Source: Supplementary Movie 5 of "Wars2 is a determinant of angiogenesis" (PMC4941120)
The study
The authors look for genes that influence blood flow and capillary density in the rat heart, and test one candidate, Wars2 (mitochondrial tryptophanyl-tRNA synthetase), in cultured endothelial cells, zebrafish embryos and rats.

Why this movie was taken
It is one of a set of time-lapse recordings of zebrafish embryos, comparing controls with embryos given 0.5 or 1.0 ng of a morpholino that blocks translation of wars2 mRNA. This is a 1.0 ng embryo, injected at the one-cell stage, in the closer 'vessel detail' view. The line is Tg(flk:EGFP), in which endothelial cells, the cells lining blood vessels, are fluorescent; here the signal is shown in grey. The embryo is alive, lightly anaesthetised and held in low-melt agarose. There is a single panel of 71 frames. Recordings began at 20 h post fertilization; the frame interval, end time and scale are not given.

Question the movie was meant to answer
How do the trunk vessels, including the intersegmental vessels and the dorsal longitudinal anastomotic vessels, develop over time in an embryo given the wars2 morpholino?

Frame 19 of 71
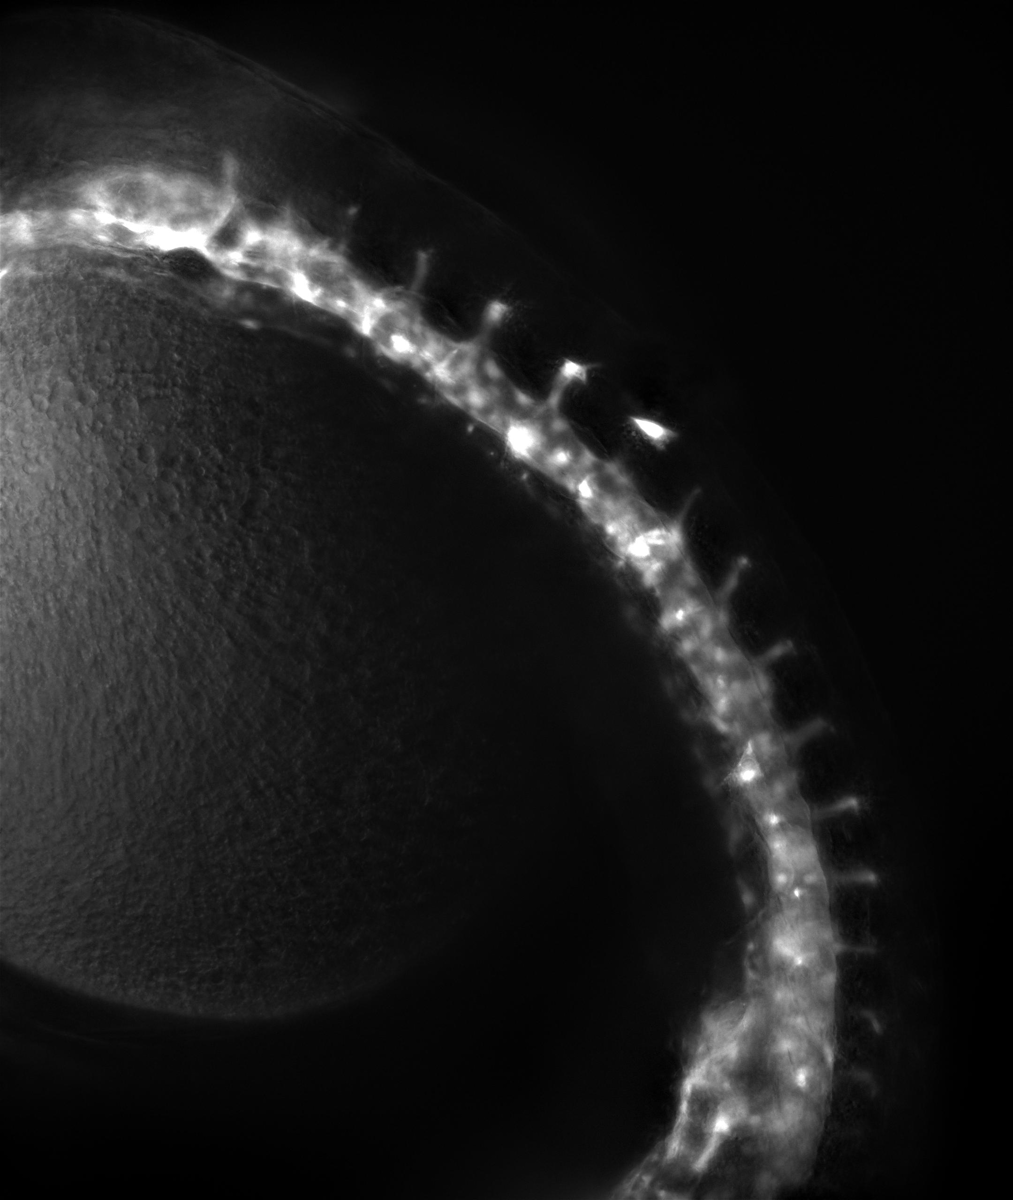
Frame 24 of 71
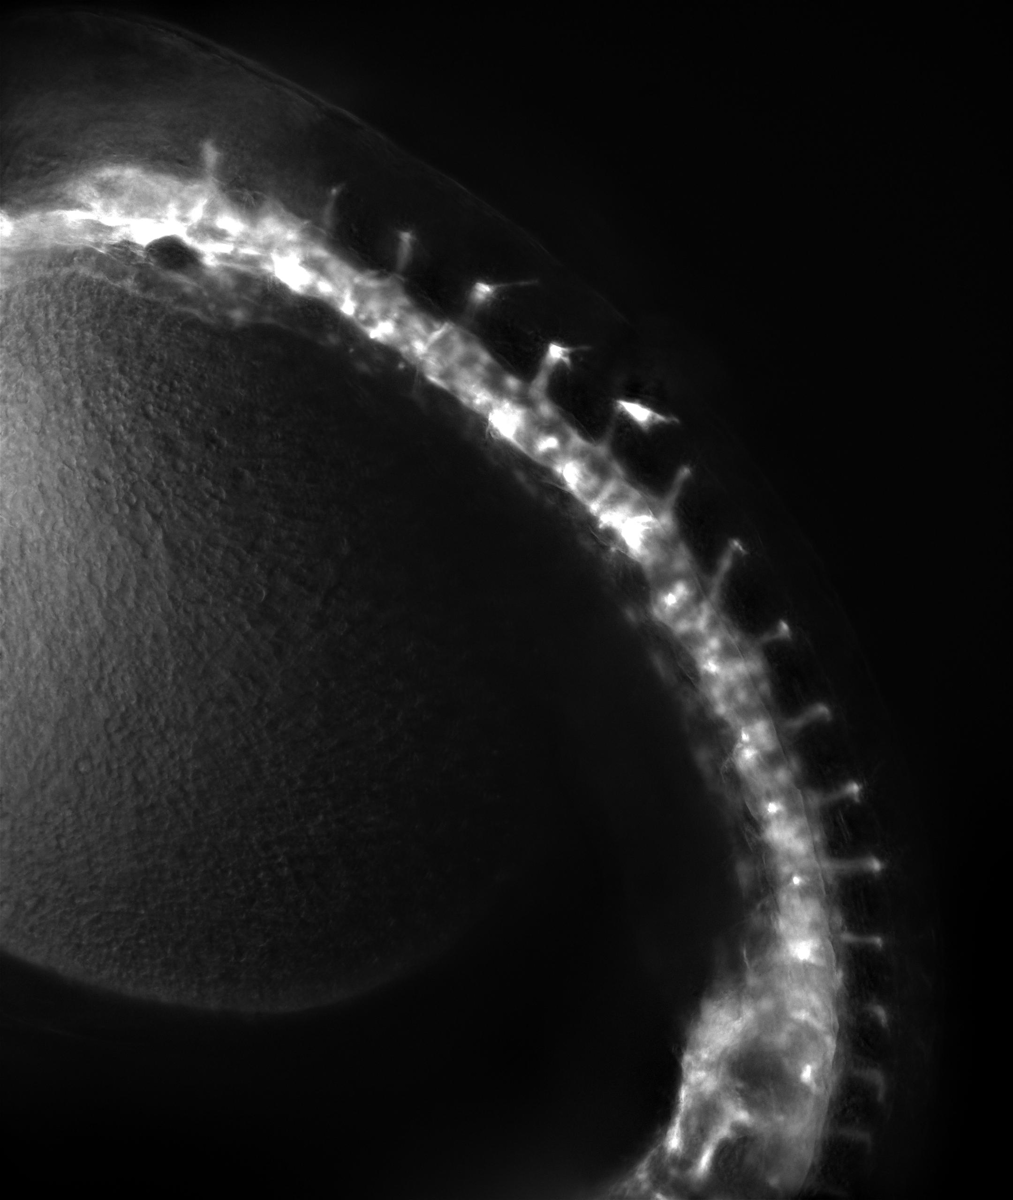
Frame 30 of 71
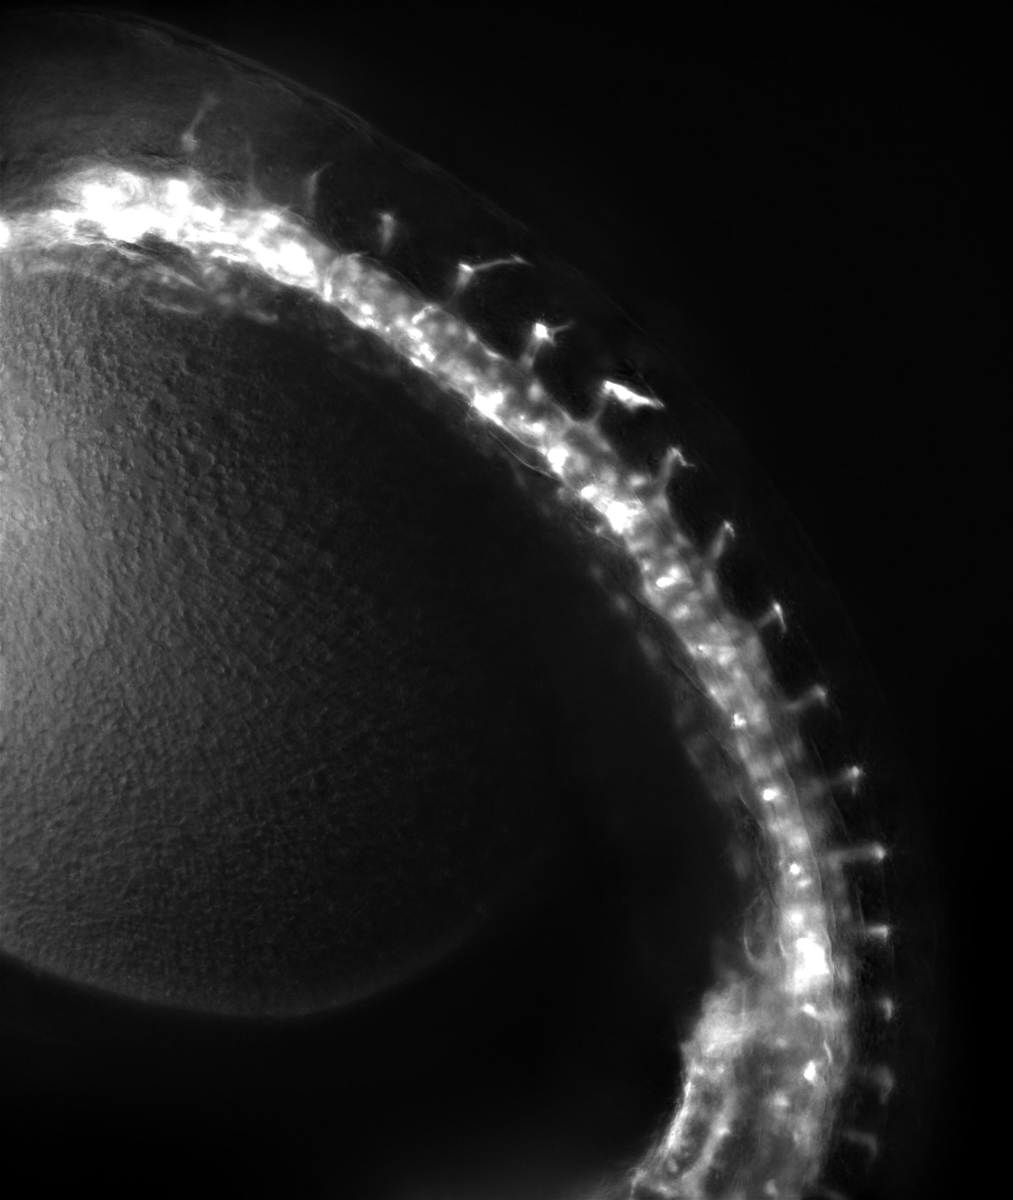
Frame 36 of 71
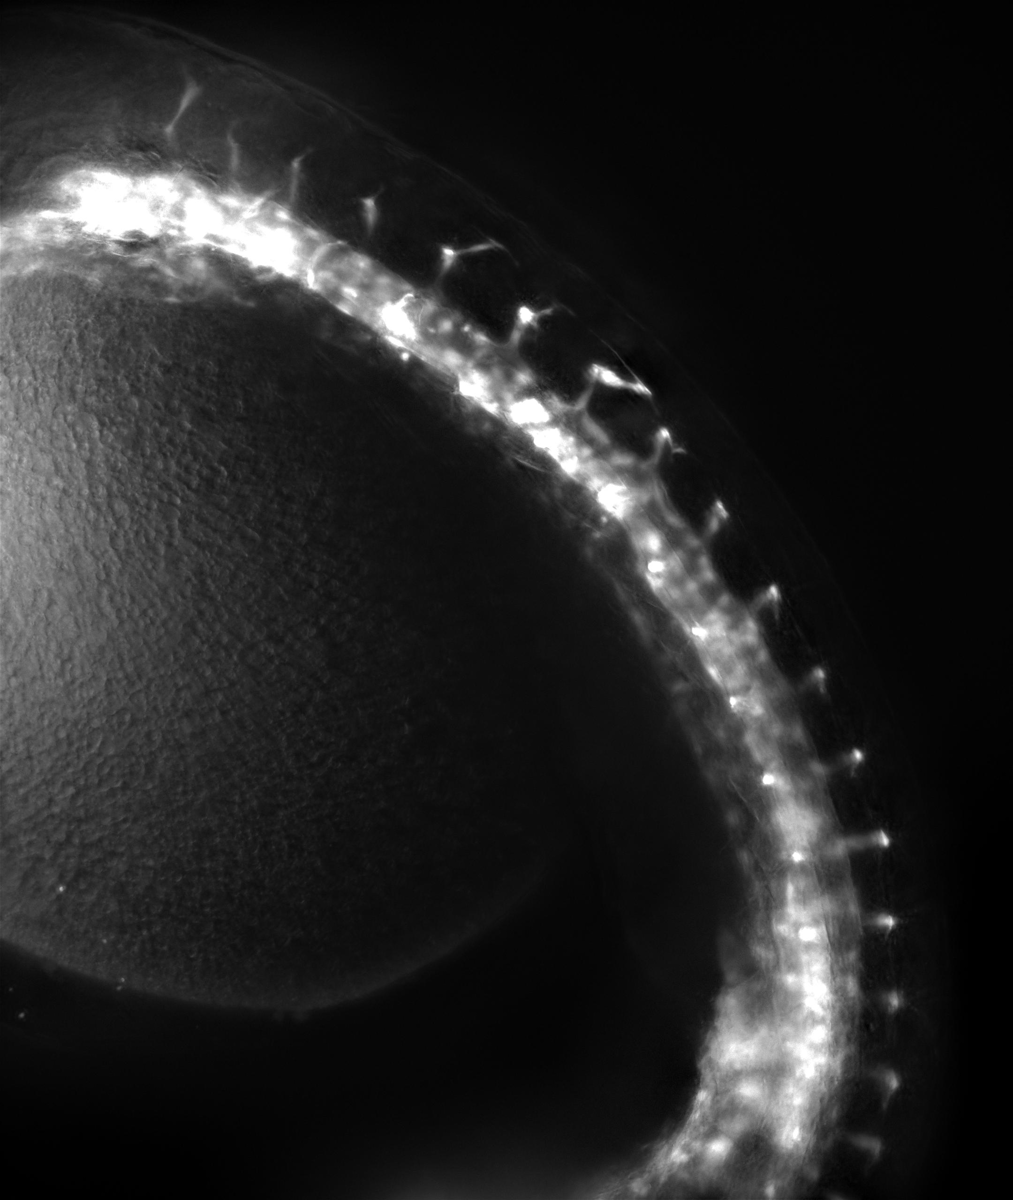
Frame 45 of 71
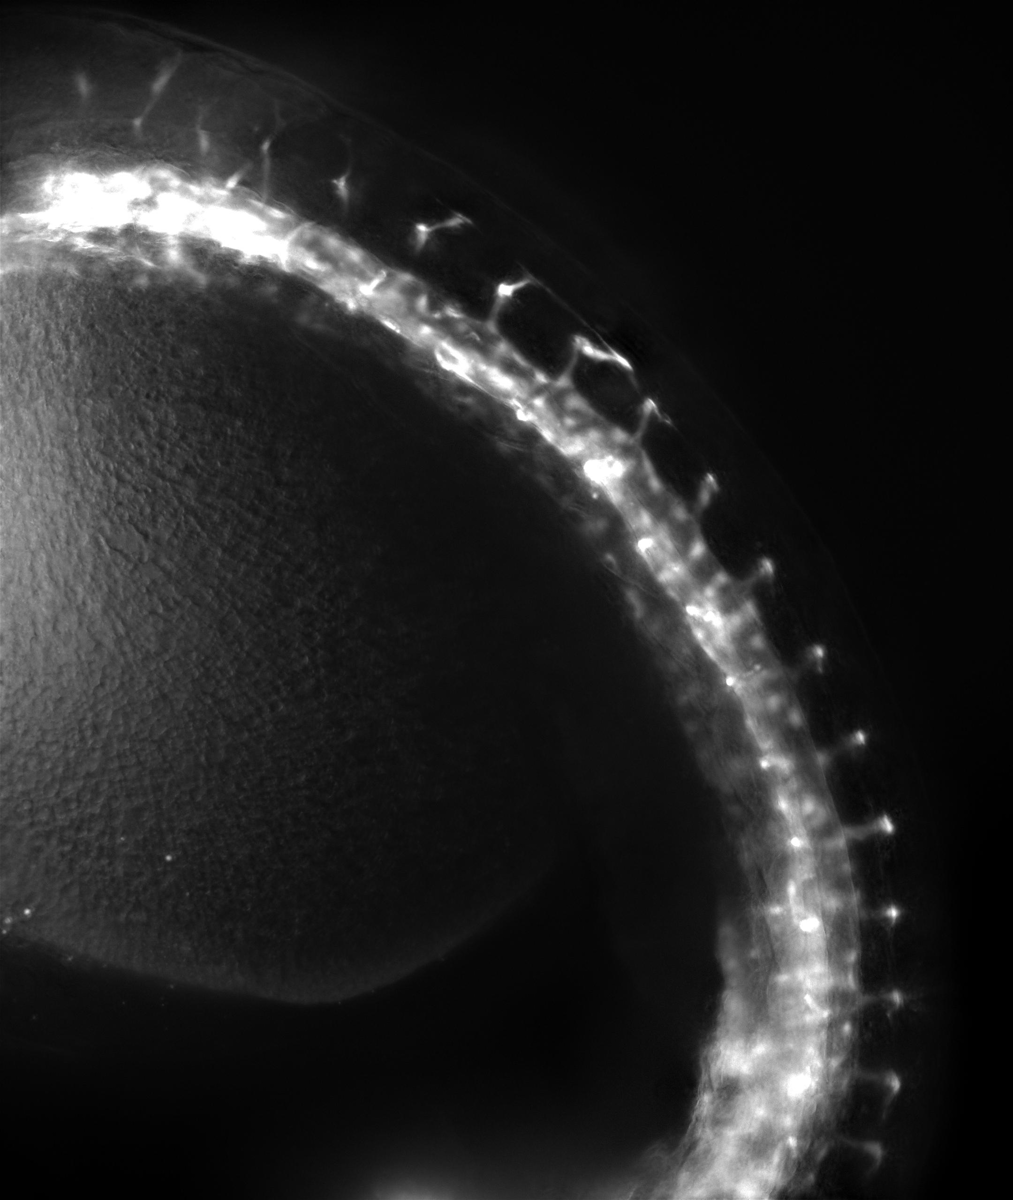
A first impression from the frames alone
Sprouts that started at different times stop at a similar relative height. Posterior sprouts begin after the mid-trunk ones, yet by the later frames both groups stand on short stalks with knobbed, spread or hooked tips well below the dorsal body edge. If growth had simply run down at one moment throughout the embryo, younger sprouts should be left clearly shorter. A shared stopping level points instead to a positional checkpoint, probably near the horizontal myoseptum, that the morphant cells cannot pass. In established work, repulsive semaphorin-plexin cues and somite signals shape this path. The exception is a few anterior sprouts that climb further.

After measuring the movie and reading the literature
Vessel sprouts stall at mid-body height
In one zebrafish embryo with reduced wars2, ten of ten tracked mid-trunk and tail vessel sprouts, which got going at different times, stopped roughly half-way up the body wall and stayed there, a kind of stall already reported after other gene knockdowns.

What is untested comes first: there is no myoseptum marker, no signal staining, no nuclear count, and one embryo per condition. So the cause of the stall, and the identity of the level, are inference.

Trunk sprouts of the zebrafish leave the aorta in sequence and normally climb to the back, where they join. The first reader saw sprouts that start at different times yet stop at one height. The pixels support this for 10 of 10 tracked sprouts behind the bright wedge cell. In the straightened trunk they reached 80% of plateau between frames 10 and 20 and settled at a mean 0.45 of the cord-to-dorsal-edge distance, with 12% spread. Later arrivals were not shorter (rank correlation +0.58 with height, p=0.08; +0.32 with fraction, p=0.37). The median was 0.44 at frame 19 and 0.47 at frame 71. Against a strict stop, nine of ten late slopes are positive, P4 crept from about 0.41 to 0.53, and single sprouts scatter from 0.34 to 0.62. Anterior sprouts climb further, as stated.

The control embryo suggests why. Its sprouts had a median of 0.45 at frame 12 and 0.92 at frame 36, after passing through a stage with bright bent heads. These are snapshots, not tracked sprouts, so a control pause is likely rather than proven here. A second morphant stands at 0.44-0.48 to the end. Published work places the leader's division and onward climb at the myoseptum or midline. The simplest reading is an ordinary pause point made persistent.

A positional checkpoint is thus partly supported. A repulsive barrier is not shown: weak drive to restart, failed division or an equal growth allowance per sprout fit as well, and Sema3fb promotes growth here.

The paper reports delayed or absent elongation and counts defects by somite, but gives no stop level or arrival timing. The phenotype is in print for other genes: nr2f1a and ftr82 morphants stall 'at mid-somite'. What remains new is arrival timing in a single wars2 embryo.

A caution about the files: Movies 5 and 3 show the same embryo (correlation up to 0.954 against 0.74-0.75 for the others; zero lag at 4 of 5 frames), and Movie 4 matches Movie 6. The formats agree: Movie 4 is a detail view and Movie 5 a whole-embryo view. Movies 4 and 5 appear exchanged, so this embryo probably received 0.5 ng, if Movies 3 and 6 are labelled correctly. The stall is seen in both morphants either way.

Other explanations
1. Fixed growth allowance: each sprout has one cell's worth of extension and so ends at a similar length. For: thin stalk with a single knob. Against: the knobs stay active, with fine streaks and side branches; control heads sit at a similar level. Not excluded; about 35% as a contributing cause (may coexist with the main reading).
2. Semaphorin-plexin barrier, as the first reader suggests. For: such cues shape the path. Against: nothing here tests it; a weak VEGF response would do as well, and the paper likens the phenotype to disrupted VEGF. About 10-15%.
3. Embryo-wide shutdown at one moment (toxicity, light damage). Against: arrival at frames 10-20, no fall in height with later arrival. Weak point: the arrival window is short and n=10. Under 10%.
4. Delay rather than arrest. For: the paper's 'delayed, or in some cases absent'; its 48-50 hpf panels show mostly complete vessels even at 1 ng; positive late slopes in nine of ten sprouts here. Against: none of the ten reached the anastomotic level by frame 71. Beyond the recording this is unresolved.
5. Projection, drift or focus artefact: unlikely, since heights use local base and edge and the same measure returns 0.92 in control.

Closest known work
Nearest: PMC4144922 (nr2f1a morphants; opened): highly penetrant ISV stalling 'at the mid-somite at the midpoint of angioblast migration from the DA to the DLAV' at 30 hpf; Notch activation also said to stall ISVs at the midline. Same stop level and phenotype; differs in gene. Left as new: only the per-sprout arrival timing in wars2 morphants, from one embryo.
PMC5297789 (ftr82 morphants; opened): ISVs stalled or slowed at mid-somite. Same phenotype, other gene.
PMC8412281 (sema3fb; opened): leader divides at the horizontal myoseptum; stunted sprouts with nuclear clumps below it, persistent filopodia, recovery by 48 hpf; Sema3fb acts as a pro-growth signal, not a barrier.
PMC8440837 (fars2, another mitochondrial tRNA synthetase; opened): fewer complete and shorter ISVs; passages read do not mention a myoseptum stop.
PMC4941120 (source; opened): delayed or absent ISV elongation, no stop level.

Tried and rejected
The knob-peak measure gave medians of 0.27-0.38 in the main movie and 0.30-0.55 in control, often landing on stalk or cord, so tip fraction was used; knob peaks therefore do not by themselves prove a shared pause. Threshold start frames were unreliable before frame 10, so arrival was used. Four literature searches for myoseptum stalls gave no abstract naming it as an arrest point; the match came from full text. PMC2892519 had no matching passage. Dose effect could not be tested: one embryo per dose, labels apparently exchanged.

